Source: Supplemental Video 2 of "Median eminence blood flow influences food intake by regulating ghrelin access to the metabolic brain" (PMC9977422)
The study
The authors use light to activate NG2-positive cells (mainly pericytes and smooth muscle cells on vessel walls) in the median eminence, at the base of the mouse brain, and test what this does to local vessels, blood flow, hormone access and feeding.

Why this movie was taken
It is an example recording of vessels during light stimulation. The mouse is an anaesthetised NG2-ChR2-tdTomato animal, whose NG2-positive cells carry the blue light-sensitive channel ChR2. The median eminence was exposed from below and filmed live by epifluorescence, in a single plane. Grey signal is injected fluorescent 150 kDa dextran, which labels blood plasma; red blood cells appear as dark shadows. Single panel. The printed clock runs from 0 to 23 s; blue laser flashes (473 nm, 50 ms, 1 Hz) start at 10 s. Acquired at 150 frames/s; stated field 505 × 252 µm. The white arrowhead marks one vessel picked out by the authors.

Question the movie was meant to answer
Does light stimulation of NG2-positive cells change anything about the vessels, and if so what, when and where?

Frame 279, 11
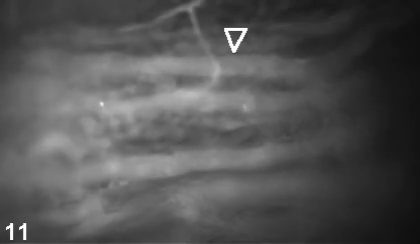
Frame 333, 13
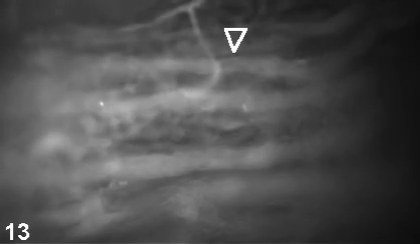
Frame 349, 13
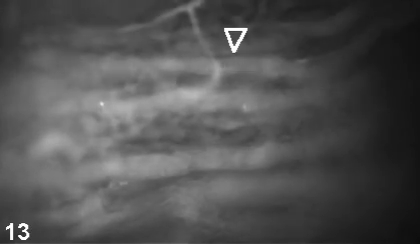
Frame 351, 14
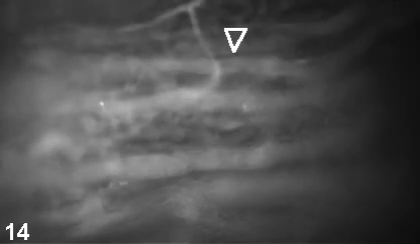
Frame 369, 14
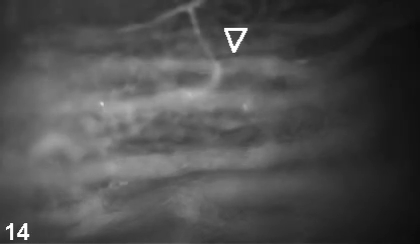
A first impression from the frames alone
Blood flow nearly stops in wide vessels whose own walls do not narrow. Seen: before the flashes, texture in the wide vessels is replaced every frame. Within one to three flashes it becomes trackable patches, and the notes put the lower vessel at about 100 µm/s just after clock 11, 25 µm/s at clock 13 and a few µm/s at the end. The walls of both vessels stay in place. Known: mural contraction in a feeding vessel can cut flow in passive vessels downstream. Inference: the flow switch lies in a small set of contractile feeders, so vessel width is a poor readout of hormone delivery in this bed. A block downstream, or a fall in systemic pressure, would look similar.

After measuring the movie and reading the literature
Wide vessels nearly stop flowing without narrowing
In one mouse, blood in two wide vessels at the base of the brain slowed to a crawl within about three seconds of light stimulation of contractile wall cells, although neither vessel became visibly narrower, while a neighbouring vessel narrowed by about a third.

The decisive test is missing: nothing here separates a block upstream from one downstream. No inlet or outlet can be traced, and I found no arterial pressure record. What follows rests on two vessels in one mouse.

The median eminence lets blood-borne hormones reach feeding circuits, so it matters what sets its flow. The reader claimed that two wide vessels nearly stop without narrowing. That is seen. Before the flashes, blood texture is replaced every frame; soon after, it forms leftward tracks that flatten steadily. The lower vessel moves at about 95 µm/s at 11.6 s, 21 at 13.5 s and 4 at 22 s. The middle vessel ends at about 3-6 µm/s, measured less reliably. Baseline speed exceeds what the movie resolves, so a percentage fall is inferred.

Neither vessel narrowed by more than 10% at any site (0 of 21 and 0 of 18), while the arrowhead vessel did at 12 of 13, median -31%. Against a wholly unchanged wall, the lower vessel narrowed 6-8% near both ends. Contrast also fell 10-16%, so flattening in depth remains possible, although areas away from these vessels dimmed about as much.

Some measurements limit the reading. Flicker fell by roughly 30% in tissue and other areas too, so slowing, or compression effects, may be wider than two vessels. The arrowhead vessel's flicker rose, but no direction of flow could be measured in it, so it cannot firmly exclude a pressure fall. In Video S1, one wide ChR2 vessel slowed to 55-100 µm/s with stable median width over 13 sites, but did not nearly stop; a connected branch narrowed 4-6% without trackable slowing. No slowing was visible in two control vessels, where tracking was poor.

The best explanation, about 55% likely, is contraction of arterial feeders. Blood comes from the right, where the field dims, and Fig 1A shows dense NG2 label on lateral arteries but sparse label on central vessels. Fig 2A, however, shows ChR2 on central vessels too. Cause and site are untested, and so is any effect on hormone delivery in this movie.

The paper reports the mean velocity fall, plots these vessels as narrowing only slightly, and says flow can change with unnoticeable diameter change. Its main explanation, friction in red-cell-sized capillaries, fits vessels of 20-25 µm poorly. Upstream arteriolar control is known from cortex. What is left as new is the per-vessel pairing of speed and width. The original 150 frames/s recordings, with inlet and outlet velocities and a small moved light spot, would settle the site.

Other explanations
1. Downstream (outlet) constriction: about 15%. For: predicts the same tracks; 2 of 18 middle-vessel sites widened over 10%. Against: lower vessel not distended (0 of 21 sites widened over 10%).
2. Local effect (flattening in depth, slight narrowing of 6-8%, wall stiffening or friction, as the authors suggest): about 17%. For: contrast down 10-16%; Fig 2F plots vessels 4 and 7 falling slightly. Against: brightness fell about as much away from these vessels (0.83-0.90 vs 0.86); friction from red-cell-sized lumens should not apply at 20-25 µm.
3. Fall in arterial pressure or heart rate: about 7%. For: no arterial pressure found in the passages read, heart rate monitored but no trace seen; flicker falls in several areas. Against: onset within 1-2 s of the first flash; controls lacking ChR2 are unaffected on average (Fig 2D). Continued flicker in the arrowhead vessel is weak evidence, because its motion has no measurable direction (coherence 0.01-0.24).
4. Artefact: about 4%. Compression may add to the general fall in flicker, but smooth coherent tracks and no repeated frames argue against it.
5. Light injury or clotting: about 2%. Against: Fig 2D velocity rises after laser off. Note the text says return to baseline while the plotted mean reaches only about 70% by 60 min.

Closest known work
Nearest: PMC9977422 (source, opened): velocity falls with small or unnoticeable diameter change in the same preparation. Left as new: pairing speed and width in 2 individual wide vessels, and the near-stop.
PMC5778006 (passages opened): cortex model using Hill et al. optogenetic data; velocity falls when constriction spreads to upstream arterioles, while pericyte-only capillary constriction does little. Same principle, different tissue, mostly simulation.
PMC7201096 (passages opened): ChR2 in cortical pericytes, about 8% narrowing, 42% velocity fall, some stalled cells. Differs: thin capillaries that narrow themselves.
PMC10771846 (passages opened): states that NG2 drivers also hit arteriolar smooth muscle; flow by laser Doppler. No wide-vessel result in the passages read.
PMC9481242 (only its opening seen in search): optogenetic arteriole constriction in cortex.
Eight of ten searches used; none returned a median eminence report of upstream control.

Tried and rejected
First velocity estimator locked at zero because static structure was not removed; redone, and redone again for the middle vessel. First Video S1 baseline was invalid (NaN from black title frames); redone. First Video S1 widths at 6 points included a control point drifting from 23.8 to 20.2 px (-15%) and a ChR2 branch from 29.0 to 27.8 px (-4%); redone with 33 sites and a null.
Arrowhead-vessel speed: no estimator gives a direction, so I withdraw any claim that it carries fast flow and any strong use of it against a pressure fall.
A pinch at the upstream right end of the lower vessel was looked for: only 6-7% narrowing at x 285-305 px, below what would stop flow in a round tube, though depth is unseen.
The relative dimming upstream was considered as a visible feeder; it could also be defocus or less plasma, so it is only suggestive.

